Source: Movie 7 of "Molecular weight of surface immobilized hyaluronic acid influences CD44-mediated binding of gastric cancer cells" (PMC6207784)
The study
The authors coat tissue culture polystyrene with a layer of poly-L-lysine and then a crosslinked layer of hyaluronic acid (HA) of one of three molecular weights (6.4, 752 or 1500 kDa). They study how two human gastric cancer cell lines, AGS and MKN45, which express the HA receptor CD44, behave on these surfaces.

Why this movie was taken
It belongs to a single-cell motility assay in which each line was filmed on each HA coating and on two controls without HA (bare polystyrene and poly-L-lysine alone). This one shows MKN45 cells on the 752 kDa HA coating. It is a single greyscale panel that looks like transmitted light; no fluorescent marker is described for this assay. Live imaging was at 37 °C and 5% CO2 with a 40X objective, one image per minute for 60 min according to the methods. The file seems to hold more distinct frames than that implies, so the time per frame is unsure. No clock or scale bar is visible, and the time since seeding is not stated.

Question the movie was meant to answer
How much, if at all, do individual MKN45 cells move on a surface presenting HA of this size?

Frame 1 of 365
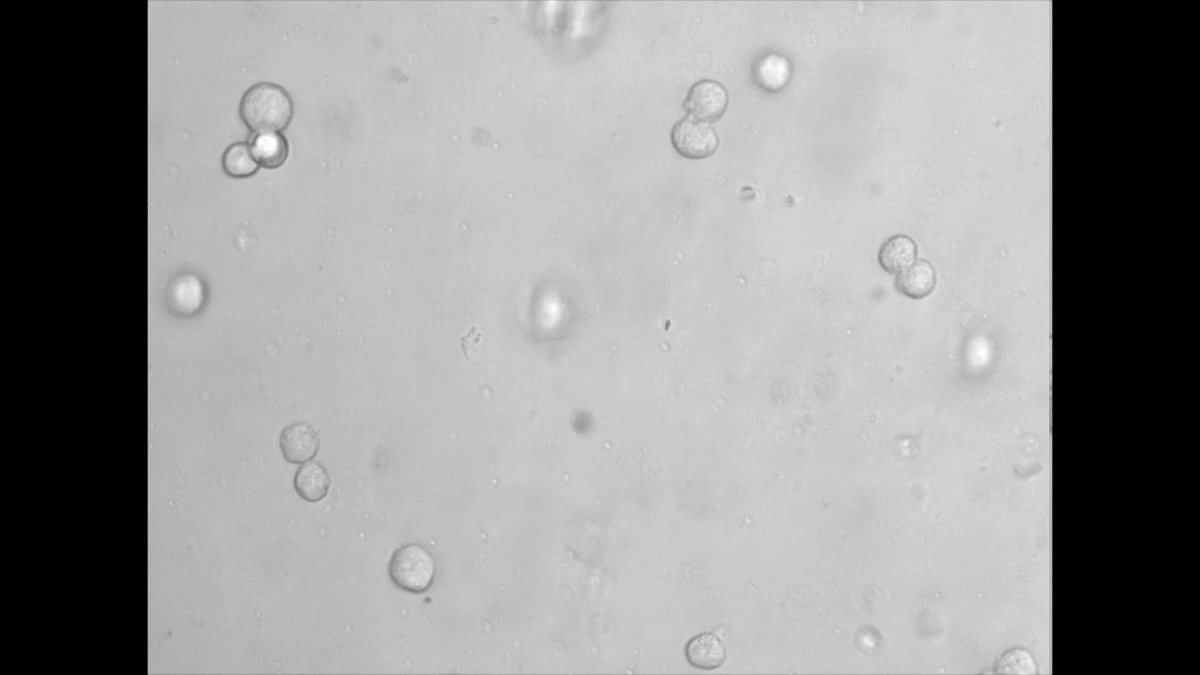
MKN45 cells, from a poorly differentiated gastric carcinoma, have been placed on a hydrated, negatively charged HA layer held to the plastic by poly-L-lysine. Their main direct handle on it is CD44, which binds HA outside the cell and can couple to cortical actin through ERM proteins and ankyrin. In other cells, crawling also needs traction, usually from integrins gripping matrix proteins while actin pushes out a lamellipodium and myosin pulls up the rear. HA offers integrins no ligand and tends to resist protein adsorption, so the assay asks whether CD44 contact with 752 kDa chains lets these cells move, merely tethers them, or does neither.

At the start the cells are round and unspread: the sharply focused ones have smooth, nearly circular outlines, with no lamellipodium or tail, so cortical tension appears to outweigh adhesion. Several sit as touching pairs, and one group has three cells; these could be recent daughters or cells that stuck together, and one frame cannot tell. A small bump beside the junction of the upper pair may be a bleb. Other cells are blurred and bright, so they probably lie above the focal plane, loosely held or floating. Whether the focused cells are anchored is still unknown; movement will have to show it.

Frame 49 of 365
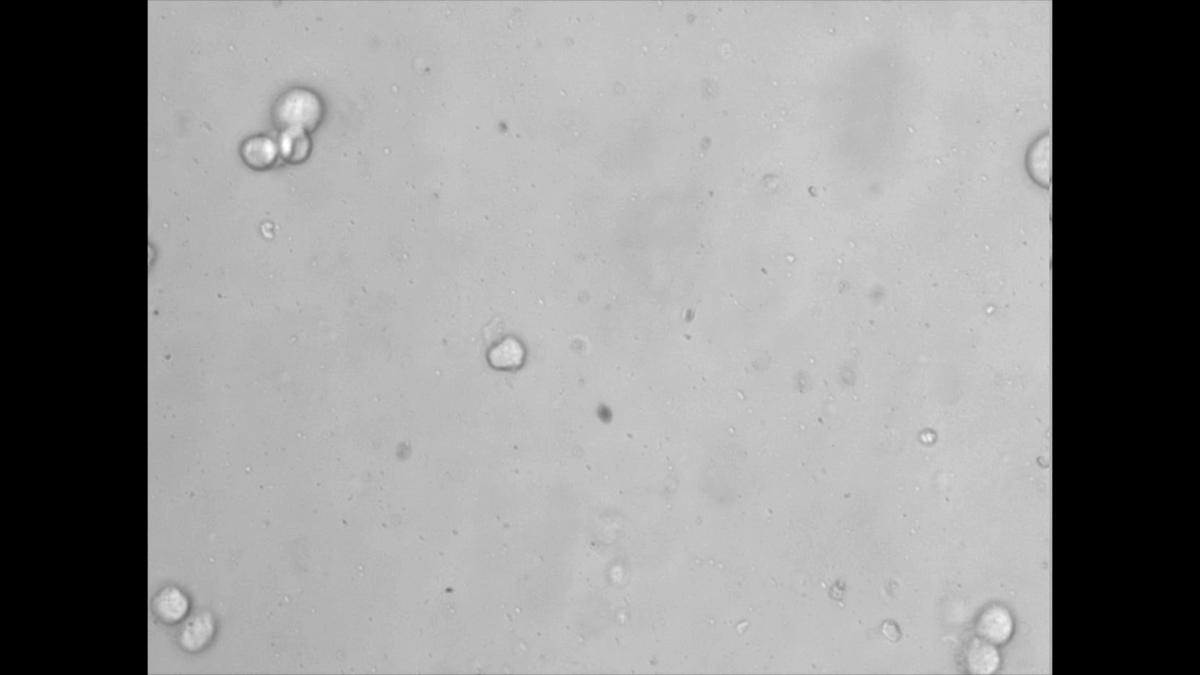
Most of these MKN45 cells turn out not to be anchored, and the medium carries them away early in the interval. Neighbouring singles and pairs shift by similar distances in the same direction, still round and with no leading edge, as expected for passive flow rather than crawling. Sharp focus at the start therefore did not mean attachment.

The cells that remain then almost stop. The cluster of three holds throughout, apart from slight rearrangement and a small drift shared with specks on the surface. A single cell arrives beside a pale patch already there and stays, so that patch is not its protrusion; debris may have caught it. Its outline later becomes lobed, probably through cortical contraction or blebbing. One newly arrived pair turns around its contact with little net travel, suggesting weak, perhaps few-point tethering. CD44–HA bonds could provide this, but gaps in the coating or debris could too. No cell spreads.

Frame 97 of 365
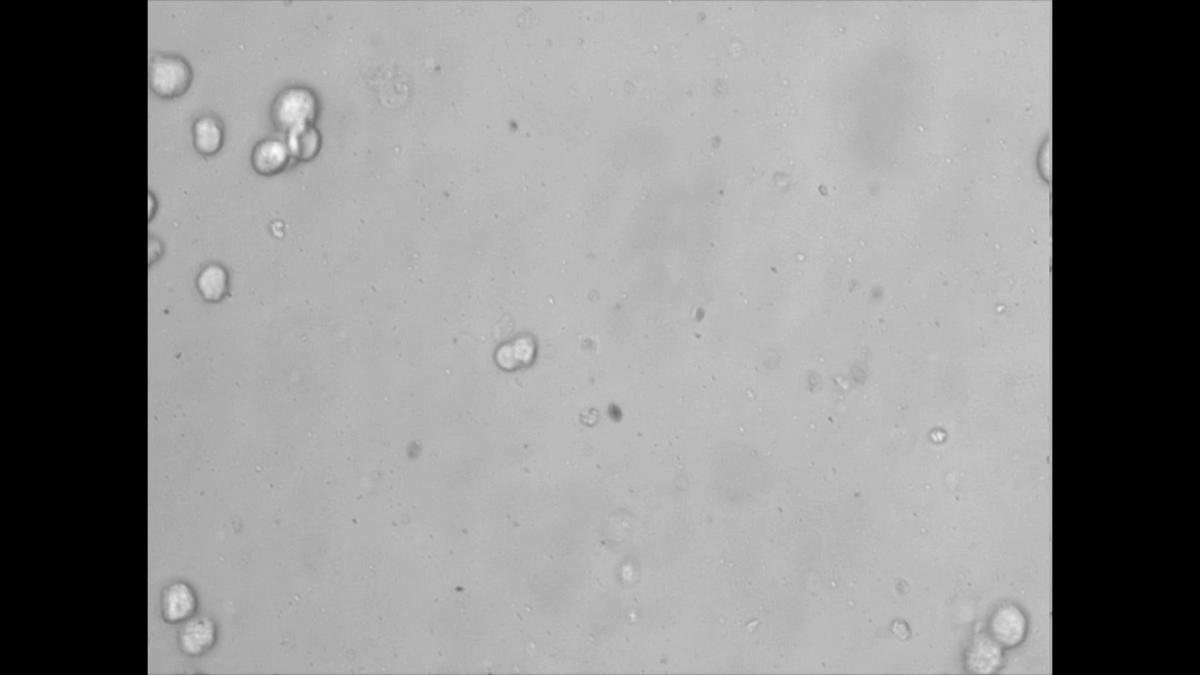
The lone MKN45 cell beside the pale patch appears to be dividing. Its lobed outline deepens into a furrow that indents both sides, and two smaller, rounder lobes now sit pressed together in the same place. This revises my last reading: the lobing was probably early cytokinesis, with a RhoA-driven actomyosin ring pinching the equator, rather than blebbing. The outline lengthens only by about a fifth, though, so the constriction may be partial, and without a view of the chromosomes a very large bleb is not fully excluded. If it is division, the cell can cycle while round and unspread, and the pair arises from one mother rather than by sticking.

Elsewhere, residual flow still delivers cells. Blurred ones pass above the surface, while a focused single on the same side as the cluster slows within a few images and settles with no leading edge. A granular particle drifts steadily the same way, which supports passive transport. The base of the cluster of three stays fixed relative to surface specks while its upper cell leans over by about a third of a diameter. The lower pairs only rock slightly, so these cells resist this flow yet do not crawl. Whether CD44 holds them is still untested here.

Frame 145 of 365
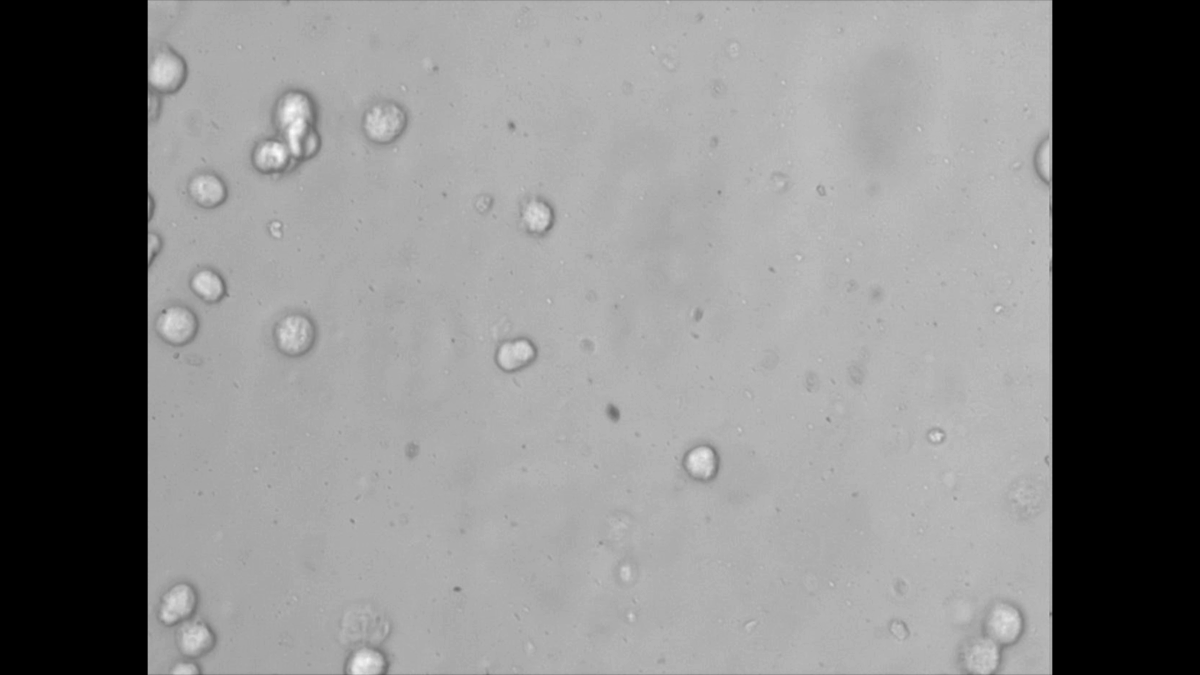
A new wave of MKN45 cells is being swept past the few cells that hold. Round singles enter and cross the surface on nearly parallel paths at a fairly steady one to two cell diameters per minute, taking each new image as one minute. Cells would hardly coordinate like that by crawling, and none has a leading edge. A small particle takes the same course at about half their speed, as expected if it lies in the slower flow near the wall.

In contrast, the single cell that settled last time turns slightly but keeps its place as a neighbour passes close by without sticking. The cluster and lower pairs also stay. Adhesion therefore differs between cells, perhaps through CD44 level, clustering or local HA, while passing cells apparently form no lasting bonds.

The probable daughters remain joined in place, now with a shallower notch. They may be pressing together after cytokinesis, but tilt or furrow regression is possible, so completed division is unproven.

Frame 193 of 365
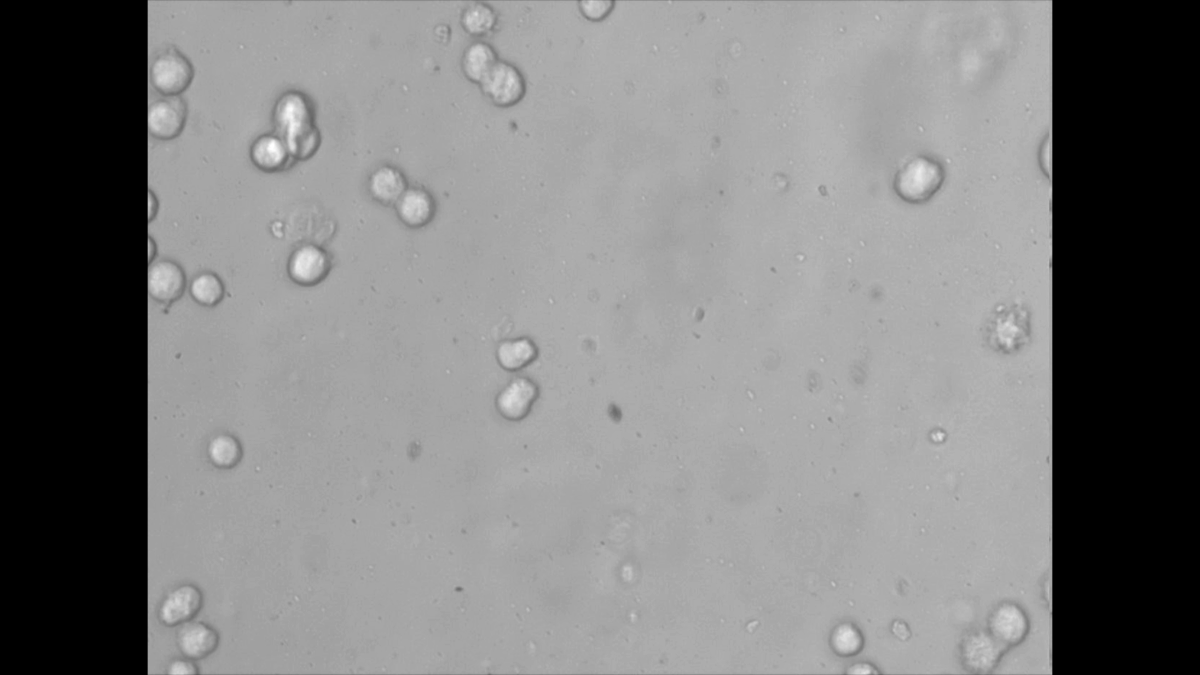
Flow still moves most of these MKN45 cells, but held cells now act as obstacles that can stop others. Separate singles and pairs travel the same way, round and with no leading edge, at a nearly steady one to two diameters per minute, which points to a continuing stream rather than crawling. Joined pairs keep their contact while turning in the flow; an elongated one slides past the cluster of three without being caught.

Two cells behave differently. One stops early against the held single near the cluster and stays, so an earlier neighbour's failure to stick there was not a general rule. Another reaches the probable daughters late and stops while other cells keep drifting. Flow may simply be pressing it against them, though cadherin-type adhesion or local HA binding could add a hold.

The probable daughters stay put and two-lobed. The notch on one side sharpens again for a time, but the body is no longer than at the start of the interval, so neither abscission nor furrow regression is established. A pale, granular body, perhaps a lysed cell, travels attached to a round one. No cell spreads.

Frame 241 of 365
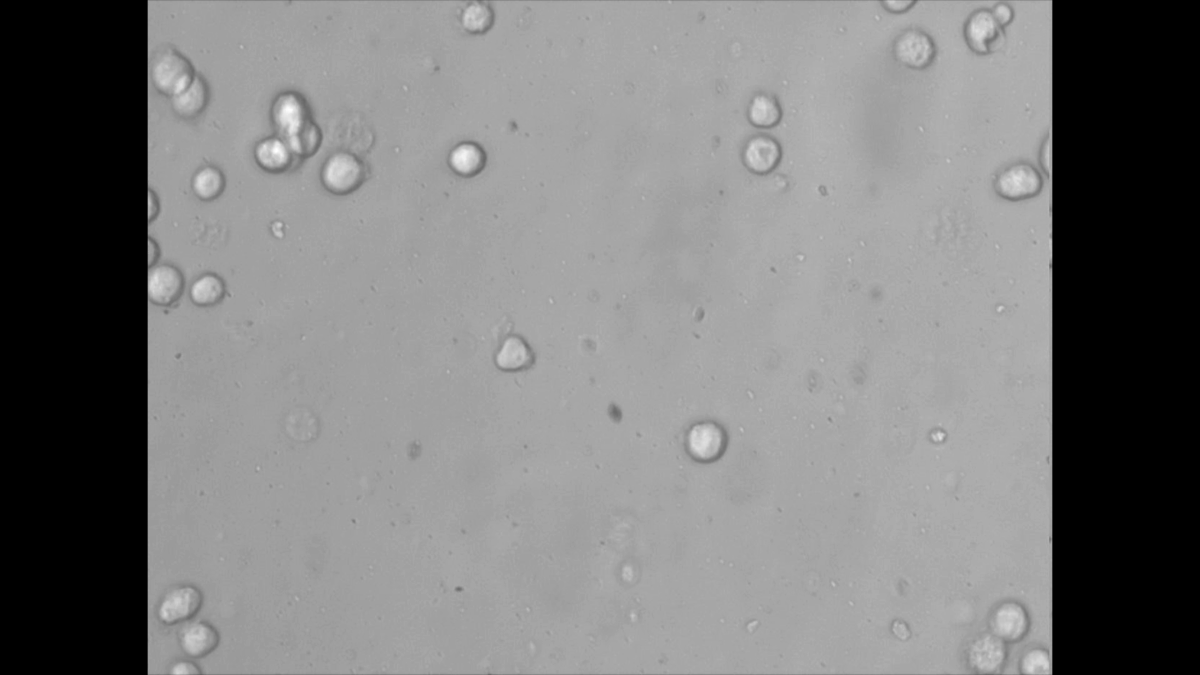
Contact with a held MKN45 cell slows drifting cells on this surface but does not keep them. The cell stopped against the probable daughters swings from their upstream side to their flank while other cells keep drifting at a steady rate, then leaves. Slowing even at the flank suggests weak, breakable adhesion or friction as well as flow pressing it on. A joined pair similarly pivots around another held cell and departs, its own bond apparently outlasting that contact.

Intact cells and a damaged-looking, crescent-shaped cell with a small bleb travel the same way, which fits passive transport. The cell joined to the pale granular body creeps more slowly toward the cluster of three, perhaps dragging on the coating, and ends beside it. The cluster and lower pairs hold, and no cell spreads or extends a leading edge.

The probable daughters now look like one triangular body, about as long as wide. Its outline covers nearly the same area as the two-lobed form did, whereas a pair tipped end-on should cover less. Furrow regression or a single deforming cell therefore becomes likelier than tilt, and division is less secure.

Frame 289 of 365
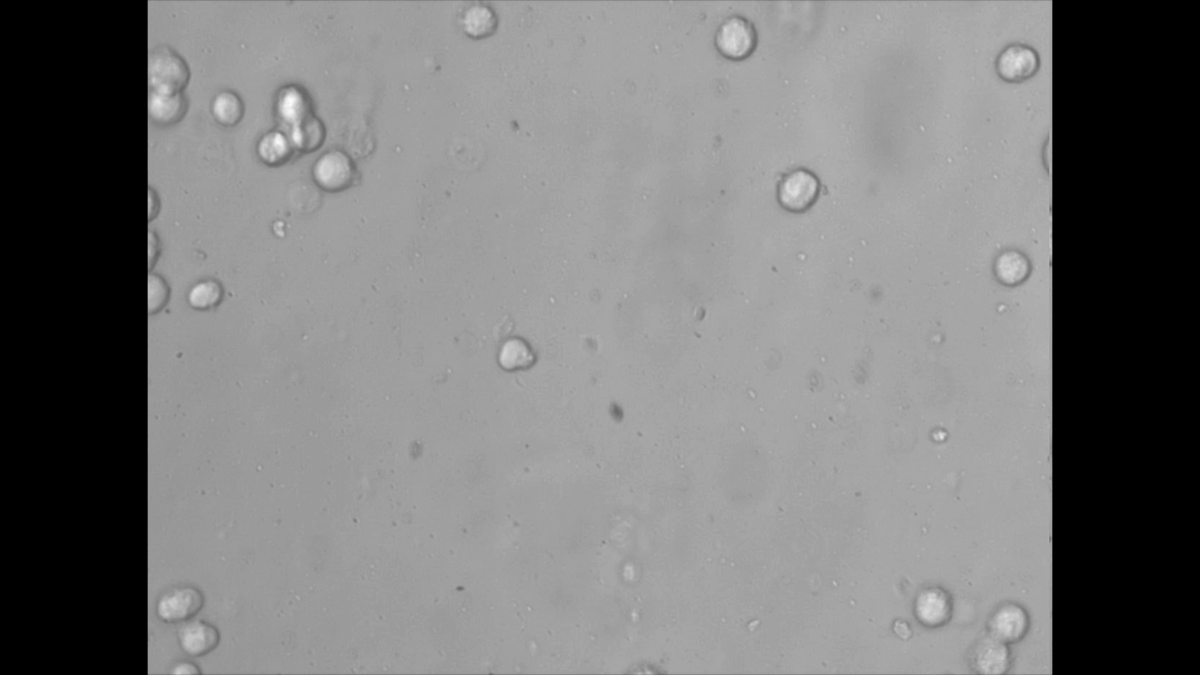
Passive transport still dominates, but flow no longer predicts every MKN45 cell's path. Drifting round cells show no leading edge, and near the end two well-separated ones swing their course together by about 30 degrees, consistent with a turn in the stream. Meanwhile, one singlet riding the stream decelerates, almost halts while others keep going, then creeps on. A brief hold fits this better than slack flow; a few CD44–HA bonds forming and breaking could cause it, as could debris or a local coating flaw.

The cell that carried the pale granular body stays beside the cluster of three, with that body still against its flank. A different, small singlet drifts in and stops between the cluster and a pivoting held pair. Another pale, ghost-like body also slows below the cluster, so slowing there need not require a living cell's active adhesion. The lower pairs hold.

The central cell stays in place as one body, now rounder with a small flank bulge. No furrow returns and its outline shrinks little, which favours a single deforming cell or furrow regression over completed division. No cell spreads.

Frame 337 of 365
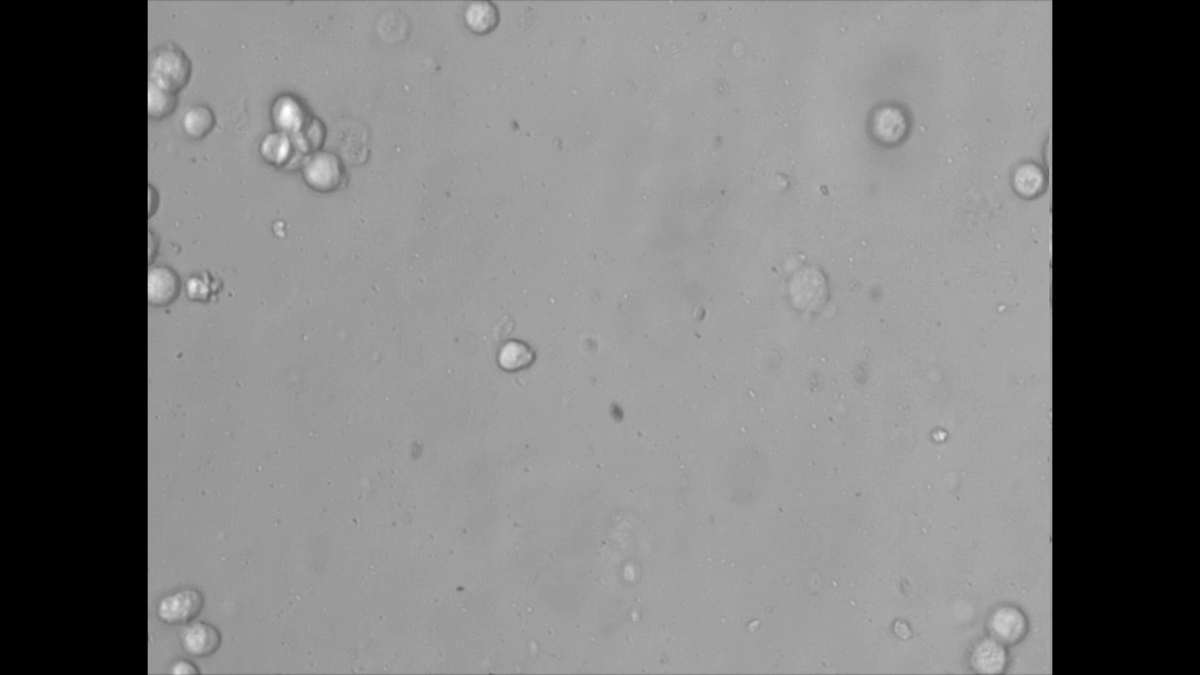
One stationary MKN45 cell, the single that settled early on, begins vigorous blebbing beside a smooth neighbour at the edge of the view. Its round outline becomes knobbly within about a minute of the start of the interval, and the lobes keep changing until it looks like a cluster of small bodies. This resembles apoptotic execution, in which caspase-cleaved ROCK1 drives myosin contraction (PMC8087448) and membrane tears away from the cortex. Lost integrin survival signalling (anoikis) is one possible trigger, but without death markers, non-lethal blebbing remains possible.

Flow still carries other cells: an intact round cell and a pale, granular, probably damaged one travel together at similar, steady speeds. Meanwhile, a singlet stops against a cell at the far edge and stays while these drift on, so contact can hold as well as slow. The ghost body below the cluster slips around it and leaves, so its slowing was temporary.

The small single by the edge pair shifts about one diameter obliquely against the stream, then slows. It has no lamellipodium, so tether pivoting or an eddy seems likelier than crawling. The cluster and lower pairs hold, and the central cell remains one body.

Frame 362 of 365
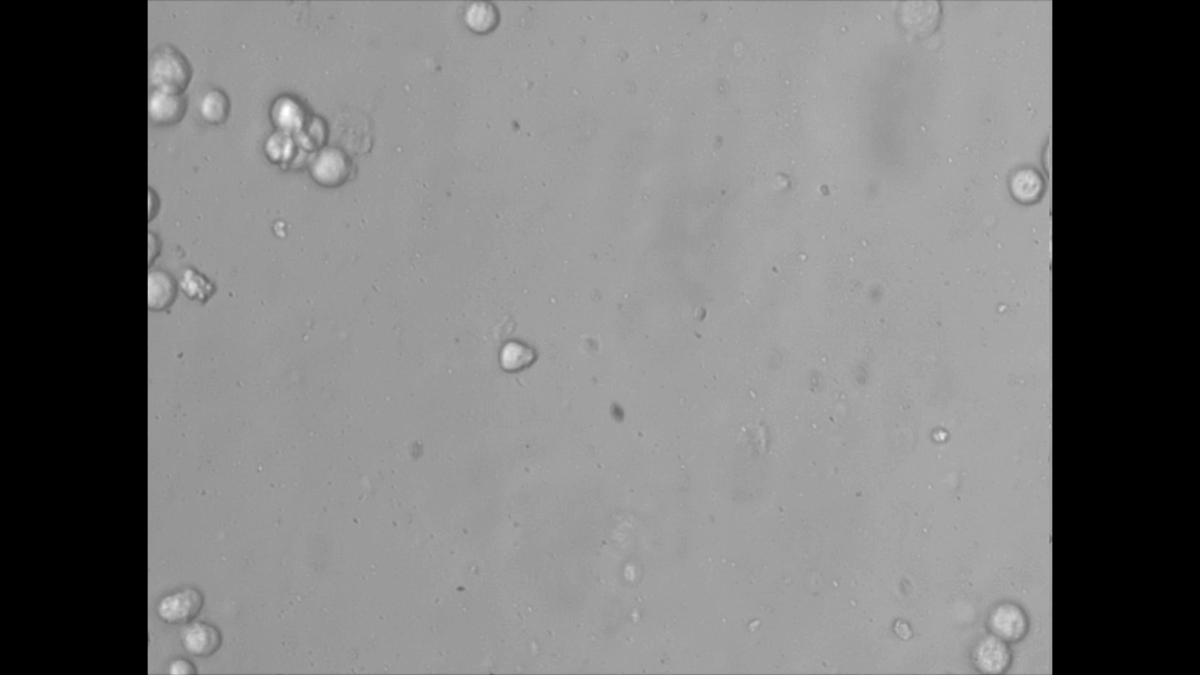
The knobbly MKN45 cell at the edge now looks like a compact mass of small lobes that keep rearranging but do not scatter. That strengthens the case for apoptotic fragmentation over transient blebbing, though without a death marker it stays probable. A cell in the cluster of three also turns more lobed, either blebbing or rotating.

Transport remains passive: an intact round cell, a pale granular body and faint debris move on parallel paths at steady rates, and their common direction indicates flow. The small single by the edge pair steps back, then shifts less than one diameter roughly with the stream, consistent with a loose tether and still showing no lamellipodium.

The cluster, corner pairs and central cell hold. On this HA, these MKN45 cells drift or stay put, and none visibly crawls; whether CD44 does the holding needs blocking and the controls.

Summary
MKN45 cells on 752 kDa HA stay round throughout, with no lamellipodium or tail, so cortical tension seems to outweigh adhesion. The file holds 61 distinct images, each repeated about six times, which matches one per minute for 60 min; six frames are therefore about one minute. Between frames 1 and 25, medium carries away most of the cells first in view; the cluster of three remains. Later arrivals drift on similar paths at roughly one to two cell diameters per minute, and damaged cells and debris travel the same way, as expected for passive transport. A minority hold: the central cell and the two lower pairs keep their places from about frame 97 to 362, as does the cluster, although its upper cell leans over by about two thirds of a diameter. Held cells also delay or stop drifting ones: a cell pauses against the central cell and then leaves (frames 187–235), while another, carrying a pale granular body, reaches the cluster by frame 241 and is still there at 362. The central cell is two-lobed from about frame 49 to 199, then a single body. One held cell turns knobbly just after frame 289, probably dying. CD44–HA bonds could do the holding, but nothing here tests that.

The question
Largely answered for this field. No individual MKN45 cell visibly crawls on this coating. The large displacements are drift: round cells enter and leave without a leading edge (frames 1–25, 97–145, 193–289). The held cells rock, pivot or change shape, but relative to fixed surface specks the central cell ends only about an eighth of a diameter from where it was at frame 19, and the lower pairs stay within about a fifth from frame 97. The small single near the edge pair moves about one diameter at most and shows no lamellipodium (289–362). Flow could hide slow migration, and tracking drifting cells would overstate motility. In the matching MKN45 movies on poly-L-lysine alone and on bare polystyrene, cells are also round, and some hold while others drift, so neither roundness nor holding requires HA. With one field each, these movies cannot rank the coatings, and absolute speeds need a scale bar.

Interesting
1. A single that settles by frame 85 stays round until frame 289, then becomes a compact mass of small lobes by frames 337–362 without washing away. This is probably apoptosis, perhaps anoikis; non-lethal blebbing is less likely. Moderate confidence. Test with caspase-3/7 reporter, annexin V and membrane-permeability dye, with and without caspase inhibition.

2. The central cell forms a furrow, is longest at about frame 103 (about 1.5 times as long as wide), then shortens to one body by frame 241 with almost unchanged outline area. A pair tipped end-on should look smaller, so furrow regression or deformation of a single cell is likelier than tilt. Failed cytokinesis would leave a binucleate cell. Low to moderate confidence. Test with labelled chromatin and membrane in z-stacks.

3. Cells differ sharply in hold: some stay while neighbours drift past, and some passing cells stop against them. About 90% of MKN45 cells express CD44 (PMC4567017), so CD44 amount or clustering is likelier to differ than its presence; cell–cell adhesion, patchy coating or exposed poly-L-lysine could also explain this. The difference is clear; its cause is not. Test with controlled shear, labelled HA, single-cell CD44 staining, and CD44 or E-cadherin blocking, or hyaluronidase.

